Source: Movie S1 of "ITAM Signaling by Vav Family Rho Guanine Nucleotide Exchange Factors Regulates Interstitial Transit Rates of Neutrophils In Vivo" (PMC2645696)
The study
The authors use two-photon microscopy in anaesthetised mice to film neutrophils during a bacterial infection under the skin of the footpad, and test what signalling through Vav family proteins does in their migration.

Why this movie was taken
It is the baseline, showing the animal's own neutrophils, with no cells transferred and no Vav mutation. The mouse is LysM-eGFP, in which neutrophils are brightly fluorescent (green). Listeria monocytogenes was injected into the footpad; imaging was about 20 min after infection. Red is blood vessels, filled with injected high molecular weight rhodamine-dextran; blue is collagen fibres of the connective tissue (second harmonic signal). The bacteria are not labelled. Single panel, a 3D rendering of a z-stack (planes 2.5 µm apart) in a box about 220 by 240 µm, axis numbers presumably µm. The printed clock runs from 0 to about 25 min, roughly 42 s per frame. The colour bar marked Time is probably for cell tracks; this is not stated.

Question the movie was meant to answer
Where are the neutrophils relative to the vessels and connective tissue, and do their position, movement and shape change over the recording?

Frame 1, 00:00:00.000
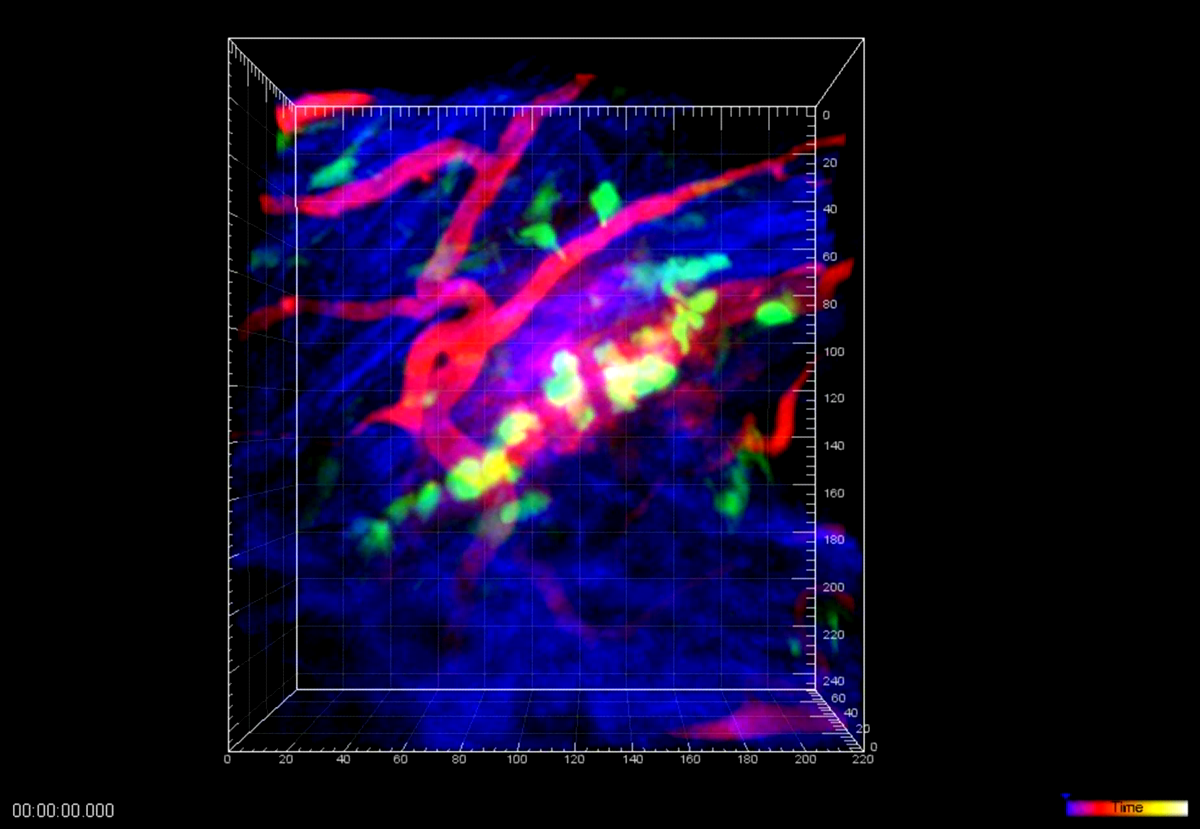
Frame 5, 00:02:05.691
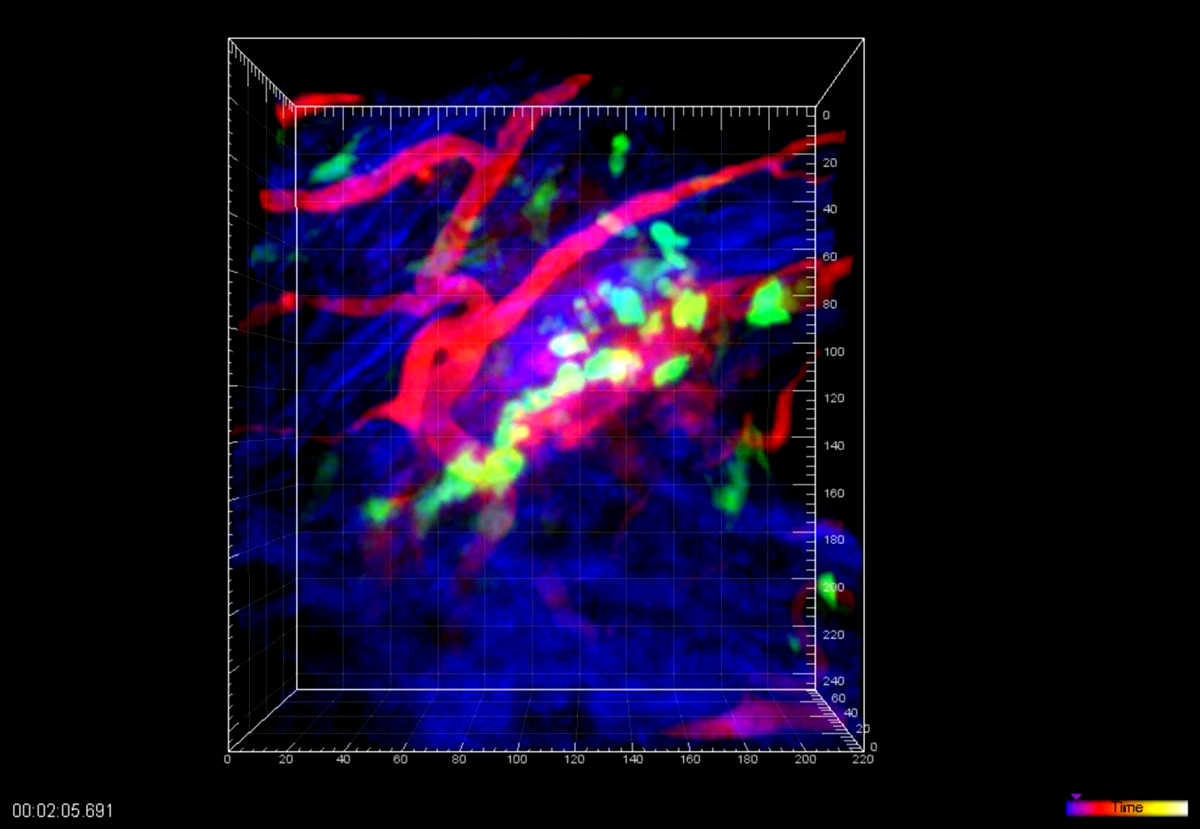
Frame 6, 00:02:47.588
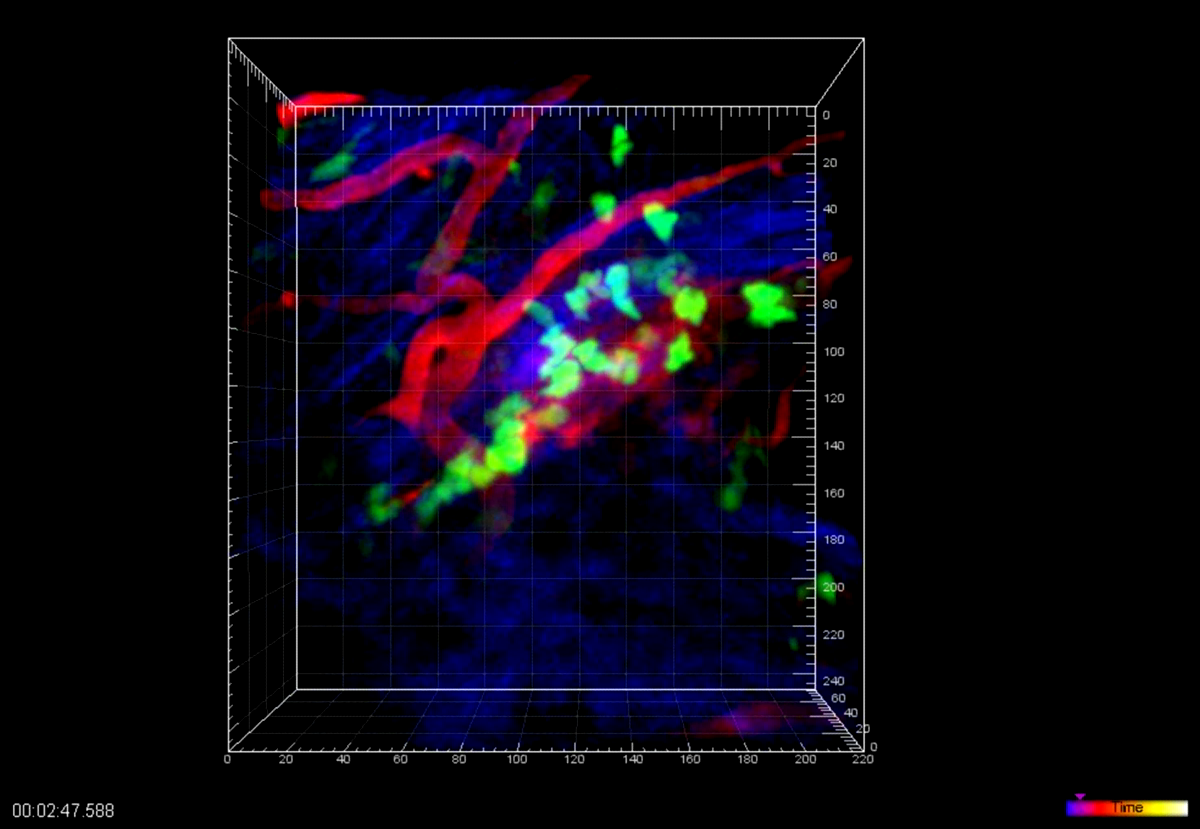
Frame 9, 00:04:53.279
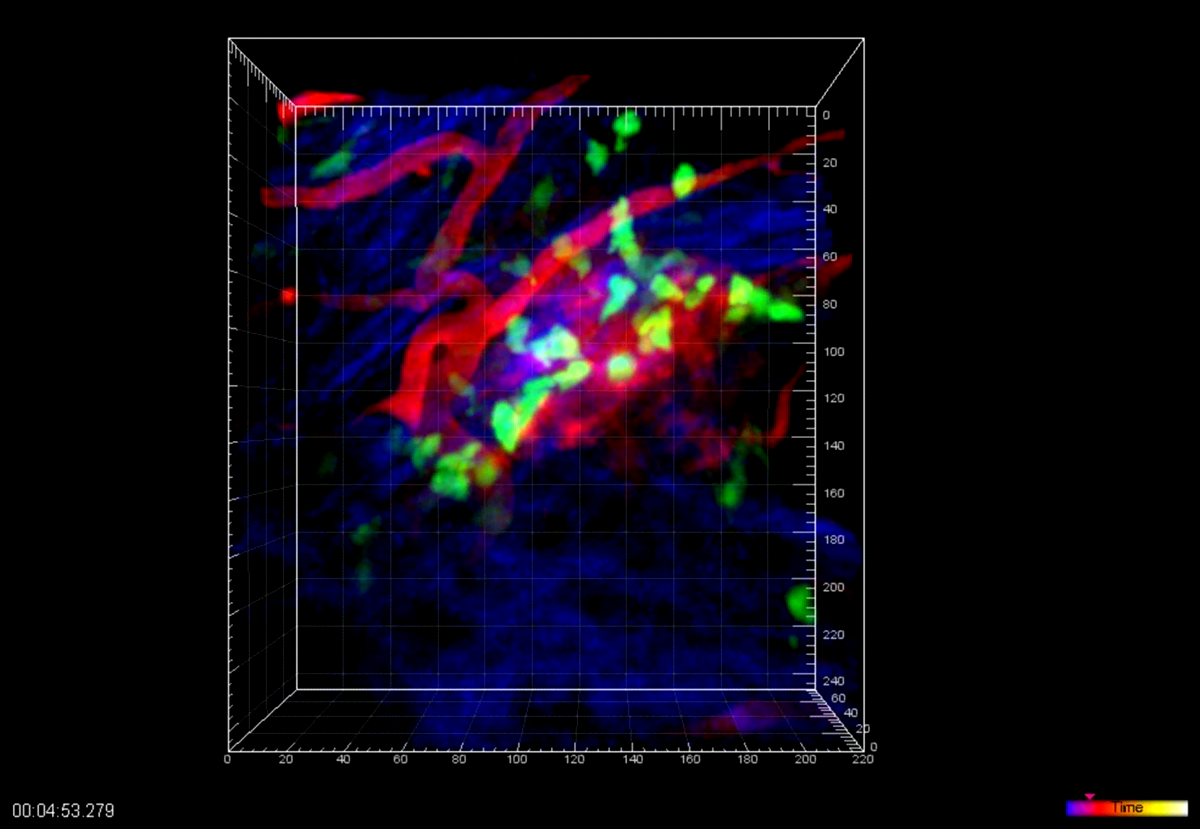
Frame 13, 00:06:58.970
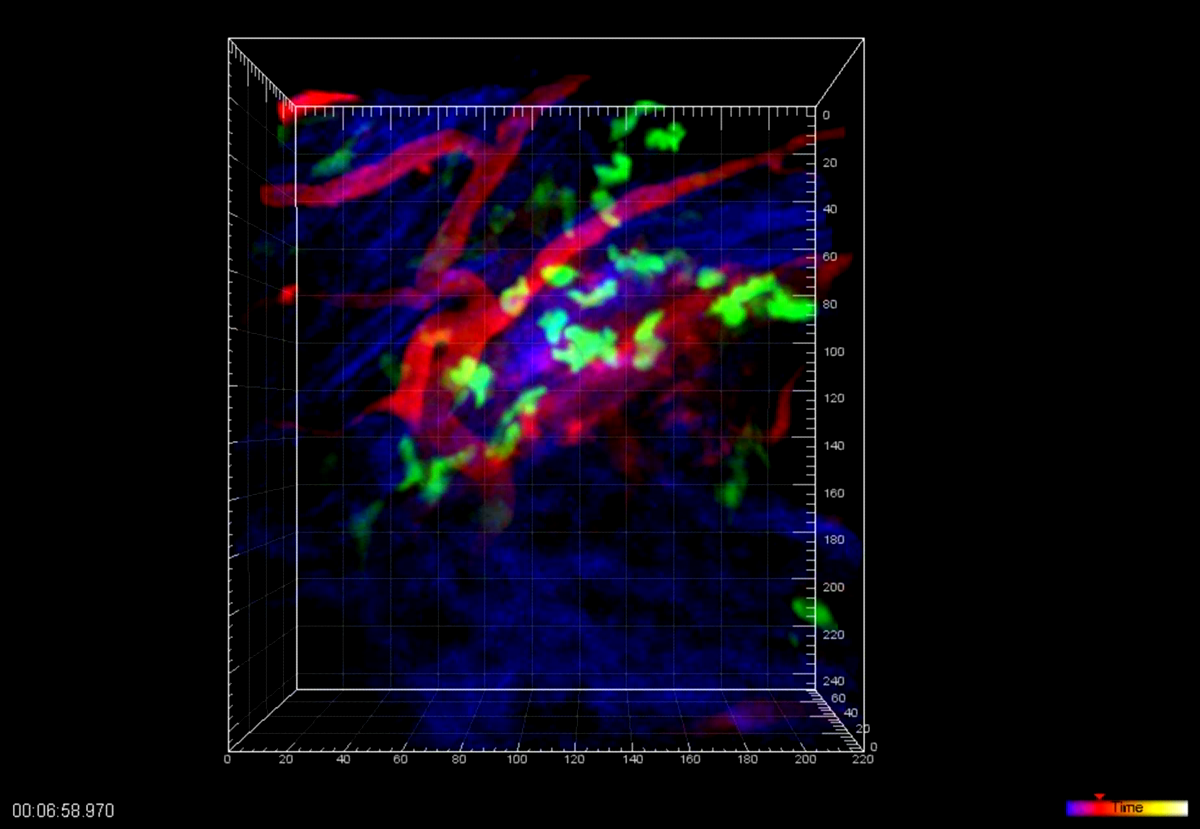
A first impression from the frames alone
Neutrophils leave the venule in surges separated by a lull. Seen: the collagen between the vessels is crowded near 4-5 min, much emptier near 11-15 min, carries a small second group at about 15-20 min, and fills again after 22 min. During the lull the venule row accumulates instead of dispersing. Inference: steady accumulation with threshold release, delay at the venule wall or basement membrane, relayed attractant signals, or uneven blood delivery could each cause this. Three groups in one field are too few to claim a rhythm.

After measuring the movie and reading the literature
Neutrophils fill a vessel, then the collagen beside it
In one film of an infected mouse footpad, the tissue beside a small vein was crowded with white blood cells twice, with a sparse interval between during which cells piled up along the vein, but chance spacing of individual departures is not ruled out.

The reader's lull is visible, but it falls short of proof that neutrophils leave in coordinated surges. The needed test, against a constant chance of exit for each cell in the row, did not clearly reject chance: a dip this deep arises somewhere in the film with p 0.13-0.52, and in the window picked by eye with p 0.007-0.17. Tracked crossings of the midline, 23 outward, were also compatible with a constant rate, as was gap occupancy (p 0.05-0.36).

What is seen, in one field over 37 time points, is this. The collagen between the venule and the slender vessel is crowded at 2-3 min (0.30 of its area), sparse at 14.7 min (0.10) and crowded again from about 20 min (0.41 at the end). The row on the venule is sparse at 10.5 min (0.185), refills to 0.51 at 18.9 min while the collagen is sparse, then thins as the collagen fills (visible). There are two surges; the proposed group at 15-20 min does not stand out. Cell area just outside the row, relative to the row, falls to 0.10 at 14-18 min from 0.37-0.50; this holds at four thresholds and after intensity scaling.

The best reading is that two cohorts cross the field, the collagen trailing the vessel by 5-6 min. Total cell area nearly halves and recovers, and the first cohort includes cells beyond the lower-left end of the venule. The lag is better than chance for smooth random curves (p = 0.017) but rests on two cycles. That cells are held at the vessel wall is untested: no wall layer is labelled and depth is lost.

Release as one coordinated event is not supported. Although 8 of 13 strips released at 19.6-20.9 min, release times were as spread as fill times (SD 1.48 and 1.49 min) and ran in order from the ends to the middle. Slow focus change is possible, since one stationary green object dims and another brightens, but being one-way it poorly explains a dip and recovery.

Movie S2 shows accumulation without release (0 of 1), under conditions too different for a fair repeat. The source paper, text and both figures, does not report exit timing. Prolonged stay under the endothelium followed by grouped exit is known, as are exit hotspots. Longer three-dimensional recordings with a labelled vessel wall would be needed.

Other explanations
1) Chance with constant exit chance (about 35%). For: gap occupancy p 0.05-0.36, crossings not over-dispersed, exit-chance null p 0.13-0.52. Against: row and gap move oppositely at 14-19 min, and the lag.
2) Uneven supply alone, by blood or along the vessel: part of the best explanation. For: total area halves and recovers. Flow not measurable; slender-vessel dye falls from 255 to about 140, partly from the gain change, and dextran leaks.
3) Shared trigger releasing a stretch together (about 8%). For: 8 of 13 strips (7 adjacent, about 40 um, filled at 11.9-15.4 min) released at 19.6-20.9 min. Against: over all 13 strips the spread of release equals that of fill (SD 1.48 and 1.49 min), the seven were chosen after the fact, release times run in order from 16.8 and 17.5 min near the ends to 20.9 min in the middle, and strips share moving clumps.
4) Fixed dwell per position: strip delays range 1.4-9.1 min and fill against release gives r = -0.43, from -0.07 to -0.82 by threshold and width, so a fixed dwell is not supported, though cells crawl along the row.
5) Drift, focus or display (about 10%). For: upper vessels drift 10-17 px; after frame 6 an upper green object dims (102 to 68) while a lower-right one brightens (75 to 85), so slow focus change is possible. Against: it is slow and one-way, scaling to the object leaves the dip at 0.10, and there is no scene jump at 19-21 min.
6) Cells entering from below the stack (about 15%): not excluded.
Percentages overlap, as several can act together.

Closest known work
Nearest, PMC6456621 (opened, passages read): LysM-GFP two-photon imaging; neutrophils stay under the endothelium over 20 min, and three left by one exit within 5 min after the first left. Same: minutes at the wall followed by grouped exit. Left as new here: only that a row and the neighbouring collagen fill in sequence across one field during bacterial infection; this movie cannot show exit spots or wall layers.
PMC9672103 (opened, passages): mast-cell-linked exit hotspots, often more than 3 consecutive neutrophils; space rather than timing.
PMC10407253 (opened, passages): first wave helps a second cross; waves imposed in a flow assay.
PMC8435793 (opened, passages): ear infection over hours to days; no minute-scale surges in the passages returned.
PMC3448630, PMC6303217, PMC8437435: abstract openings only.

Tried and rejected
Three surges or a rhythm: only 2 peaks stand out. Synchronous release along the vessel: withdrawn, since release spread equals fill spread over 13 strips and times are graded. The claim that the spill-ratio dip excludes a constant exit chance: withdrawn, p 0.13-0.52 for any window. The claim that both stationary objects are steady: withdrawn, one dims and one brightens. Display gain, drift and duplicated frames as the whole cause: unlikely. Crossing counts do not show surges. Dye as a flow readout: not usable.

